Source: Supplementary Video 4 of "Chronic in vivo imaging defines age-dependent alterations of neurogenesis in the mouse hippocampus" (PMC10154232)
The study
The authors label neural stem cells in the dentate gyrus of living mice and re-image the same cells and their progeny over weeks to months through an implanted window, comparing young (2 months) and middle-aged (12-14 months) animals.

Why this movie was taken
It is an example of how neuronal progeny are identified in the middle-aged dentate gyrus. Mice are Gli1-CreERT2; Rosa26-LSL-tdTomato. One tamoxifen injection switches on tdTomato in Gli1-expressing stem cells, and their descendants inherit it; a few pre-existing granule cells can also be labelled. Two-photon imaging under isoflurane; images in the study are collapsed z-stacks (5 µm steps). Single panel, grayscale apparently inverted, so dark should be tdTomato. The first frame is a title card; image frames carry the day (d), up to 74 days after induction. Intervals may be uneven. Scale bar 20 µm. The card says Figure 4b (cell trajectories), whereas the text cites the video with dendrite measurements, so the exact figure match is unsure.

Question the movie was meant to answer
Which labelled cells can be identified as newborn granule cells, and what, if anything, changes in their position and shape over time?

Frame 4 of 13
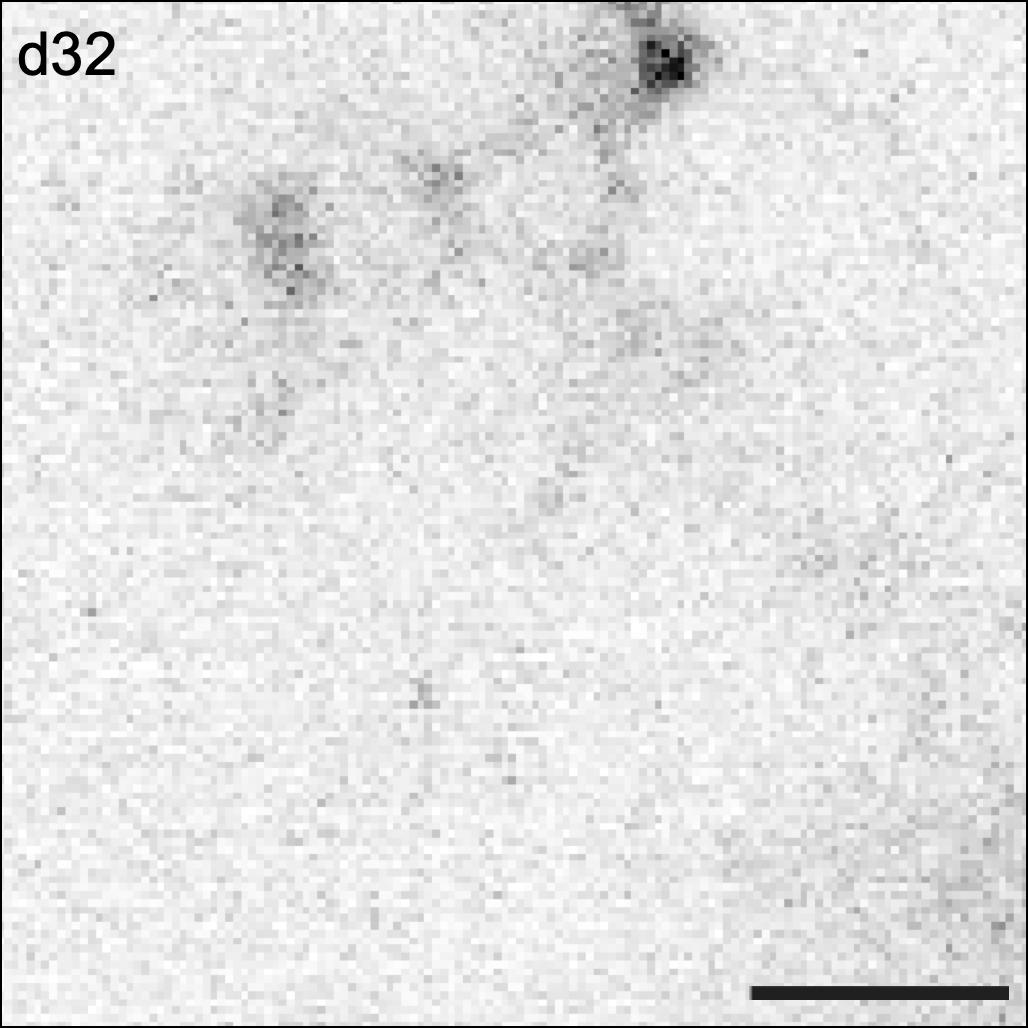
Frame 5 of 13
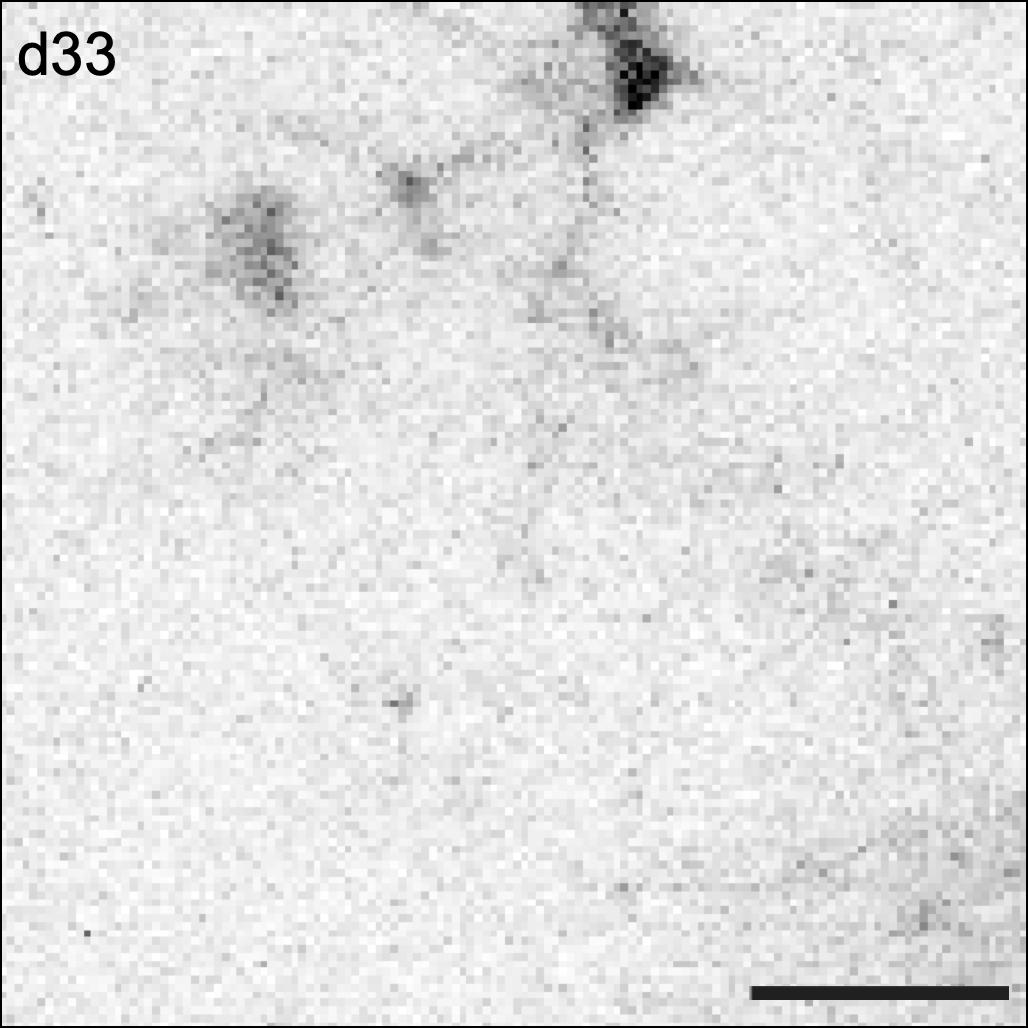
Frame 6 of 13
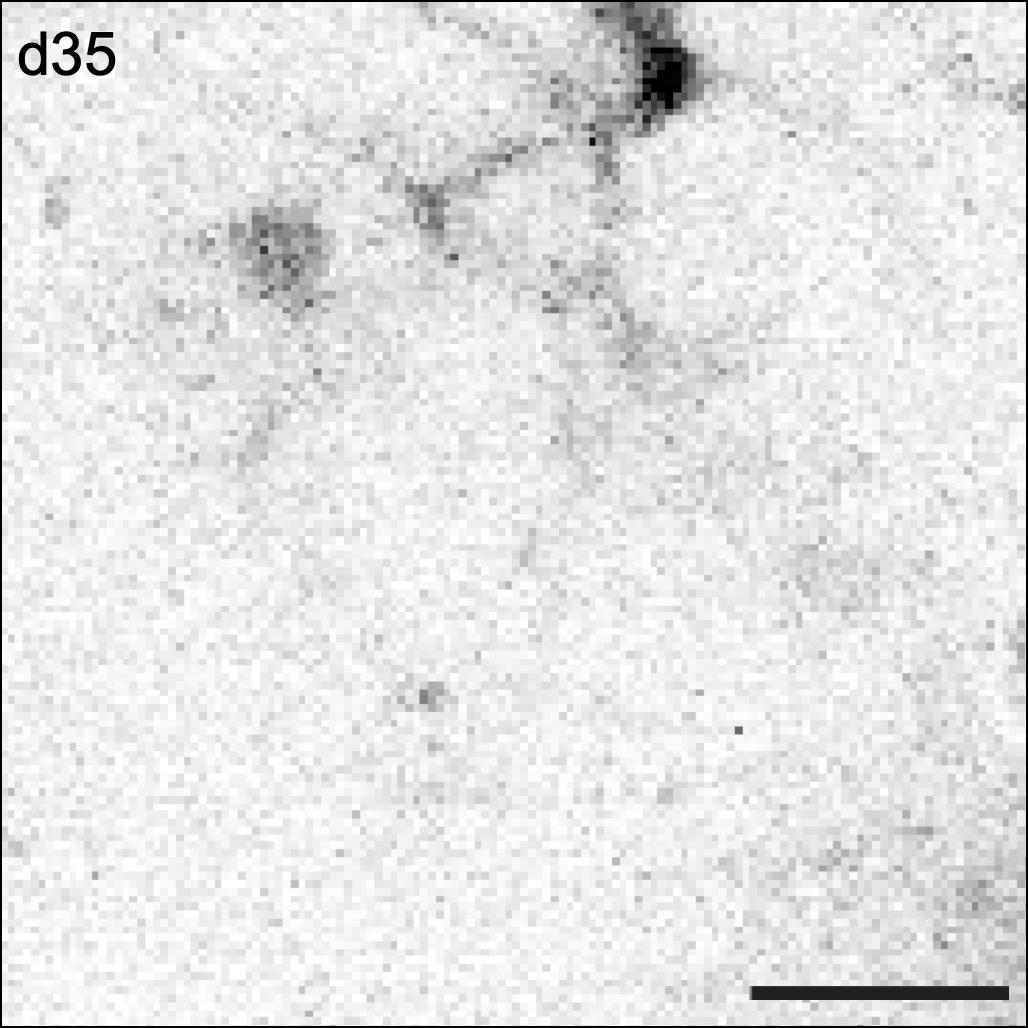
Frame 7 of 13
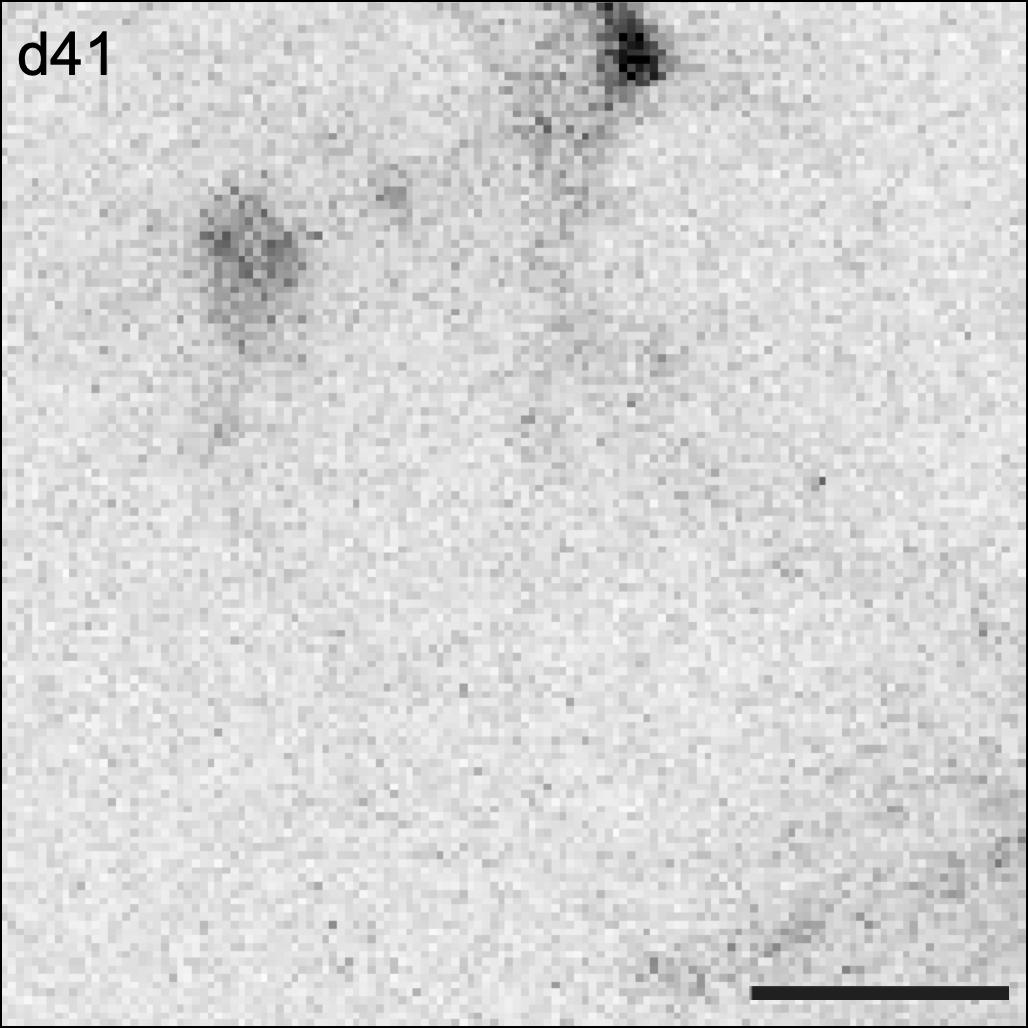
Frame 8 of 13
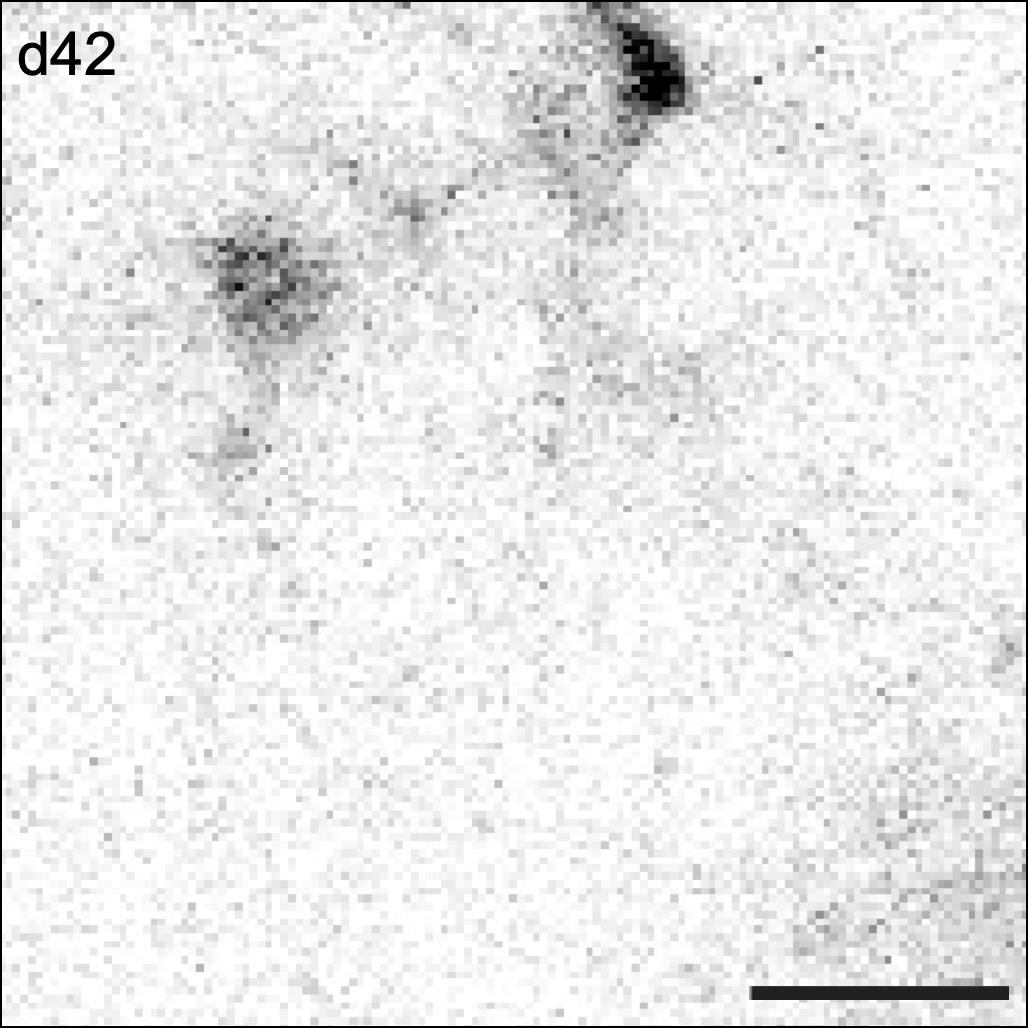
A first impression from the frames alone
A faint labelled spot on days 32-35 lies within about 3 µm of the later dendritic meeting point. Seen: a small isolated tdTomato spot recurs in the otherwise empty lower tissue on days 32, 33 and 35, strongest on day 35. It keeps nearly the same offset from the labelled neighbour each time, so it is unlikely to be noise. Relative to that neighbour, it falls between the dendritic junction and the small knob beside it on days 70 and 74, within roughly 3 µm by eye. The notes treat this tissue as an empty baseline. Inference: the first cell may already have had a dendrite reaching about 36 µm by day 32, too dim to trace, with a node or tip holding enough reporter to show. The cell would then be older than it looks, or directly labelled. Alternatively, an existing labelled varicosity or process marked a site that both dendrites later reached. It was not clearly found on days 41-42, so a chance overlay in projection remains possible.

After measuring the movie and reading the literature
Faint spot predates the neuron it seemed to mark
A faint dot in a mouse brain movie, which looked like an early trace of a new neuron's branch, could already be seen up to two weeks before that neuron arrived, so it probably belongs to something else and its closeness to the later branch point may well be chance.

The depth of the dot, the test that would settle whether it shares a place with the later junction, cannot be measured, because only collapsed stacks are supplied. Everything here concerns one dot, one field and one first cell.

The first reader saw a faint labelled dot on days 32-35 near the place where two granule cell dendrites later meet, and suggested a hidden early dendrite of the first cell. The dot is real: it is the strongest small feature in the lower tissue on 3 of 3 days, about 3 µm from the later junction. The movie's wide and zoomed scale bars disagree by about 1.23-fold, so the quoted 36 µm may be nearer 30.

Video 3 shows the same field on more days. The dot beats every random disc on 4 of 7 sessions before the cell came near (days 16, 23, 27, 30) and on 4 of 6 from day 32 to 37. It does not stand out on days 26, 28, 29, 34 and 36, is marginal on day 31, and stands out on 0 of 5 sessions from day 38 to 42. The authors' track has the first cell travelling on day 30 and in place on day 32, and Figure 4b traces a matching path from a progenitor. A dendrite of that cell cannot explain a dot seen on day 16.

Some measurements pull the other way. The early dot lies 2 µm lower than the later one, so two objects are possible. Diffuse signal already lies where the soma later sits, though it becomes compact only at day 32. A weak ridge runs from soma toward dot on days 32-35 (p 0.007), against my first test; yet it is equally strong on days 26-30, before the cell came, and gone on days 36-40. A dim early dendrite is therefore neither shown nor excluded. What is refuted, at about 90%, is that the dot is evidence for one.

The owner is inferred. A process of the older labelled neighbour descends toward the site, with a fainter link to the dot on days 16-30. I put a tip of that process at about 50%; a fragment or neurite of another cell is the main alternative.

That the dot marked a meeting place is untested. About 15% of the tissue lies within 2.9 µm of a bright later node and 58% within that distance of some later neurite, so closeness in projection means little. Its disappearance may reflect dimmer imaging.

The nearest paper I opened is the source itself. Its Figure 4b and Video 3 supply the cell's history; neither those nor Figure 3 or Extended Data Figure 4 mentions the dot. Slice-culture work (PMC5335612) shows dynamic young dendrites but nothing like this. I score it low.

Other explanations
(1) The spot is an early dendrite node of the first cell, which is older or directly labelled. FOR: within 3 µm; weak ridge on d32-35; diffuse signal at the soma place before d32. AGAINST: spot present on 4 of 7 pre-arrival sessions, tracked migration, ridge equally strong before arrival, spot absent on 5 of 5 sessions d38-42. About 5%.

(2) Two different objects: an early process tip (d16-30), then a separate structure, possibly of the first cell, at nearly the same place (d32-37). FOR: 2 µm shift in y; gaps on d26, 28, 29, 31. AGAINST: same x within 1 px; another isolated spot near (153,205) also moves up by several px over this period, although a blob near (440,333) does not. About 8% (part of it overlaps rival 1).

(3) Noise. AGAINST: no null disc matched it on 8 sessions over 21 days. Under 2%.

(4) Neurite or debris of another labelled cell. FOR: other small spots persist in the field. AGAINST: possible link to the neighbour. About 35%.

(5) A landmark both dendrites later used. AGAINST: about 15% of the box lies within 2.9 µm of a bright late node and about 58% within 2.9 µm of some late neurite; the spot was undetected for days before the dendrite came. Depth untested. About 4%.

(6) Loss after d37 caused by changed stack depth or dimmer imaging. Not excluded: the neighbour's signal falls from 138-200 (d32-36) to 96-167 (d37-43).

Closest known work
PMC10154232 (opened; passages, figures, videos): nearest. Same field and first cell; reports its migration and slow dendrite growth at middle age. It does not mention the spot. What is left as new is only the unremarked spot itself.
PMC5335612 (opened; passages): slice-culture time-lapse of newborn granule cells whose dendrites extend and retract. Similar in dynamic young dendrites; differs in system and has no pre-existing spot at a later crossing.
PMC7297534 and PMC11459179 (abstracts only): fine processes of hippocampal stem cells; relevant only to the possible owner.
Searches in checks returned no paper about a labelled spot predicting a dendritic junction.

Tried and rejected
Noise or hot pixel: rejected. Drift: soma, knob and process agree on d32-35 but the knob fails after d58, so late positions rest on the soma. Scale changes in Video 3 (bars 87-99 px) were corrected. The straight-line soma-to-spot ridge test in a check is withdrawn as evidence: with small positional tolerance it gives a weak ridge, and its straight control missed the true, curved dendrite on d45-48 (p 0.083). The curved control in a check does find that dendrite on d46-51 (7.03, p 0.000). All p values are uncorrected and lines were chosen after seeing the averages. Depth could not be tested.

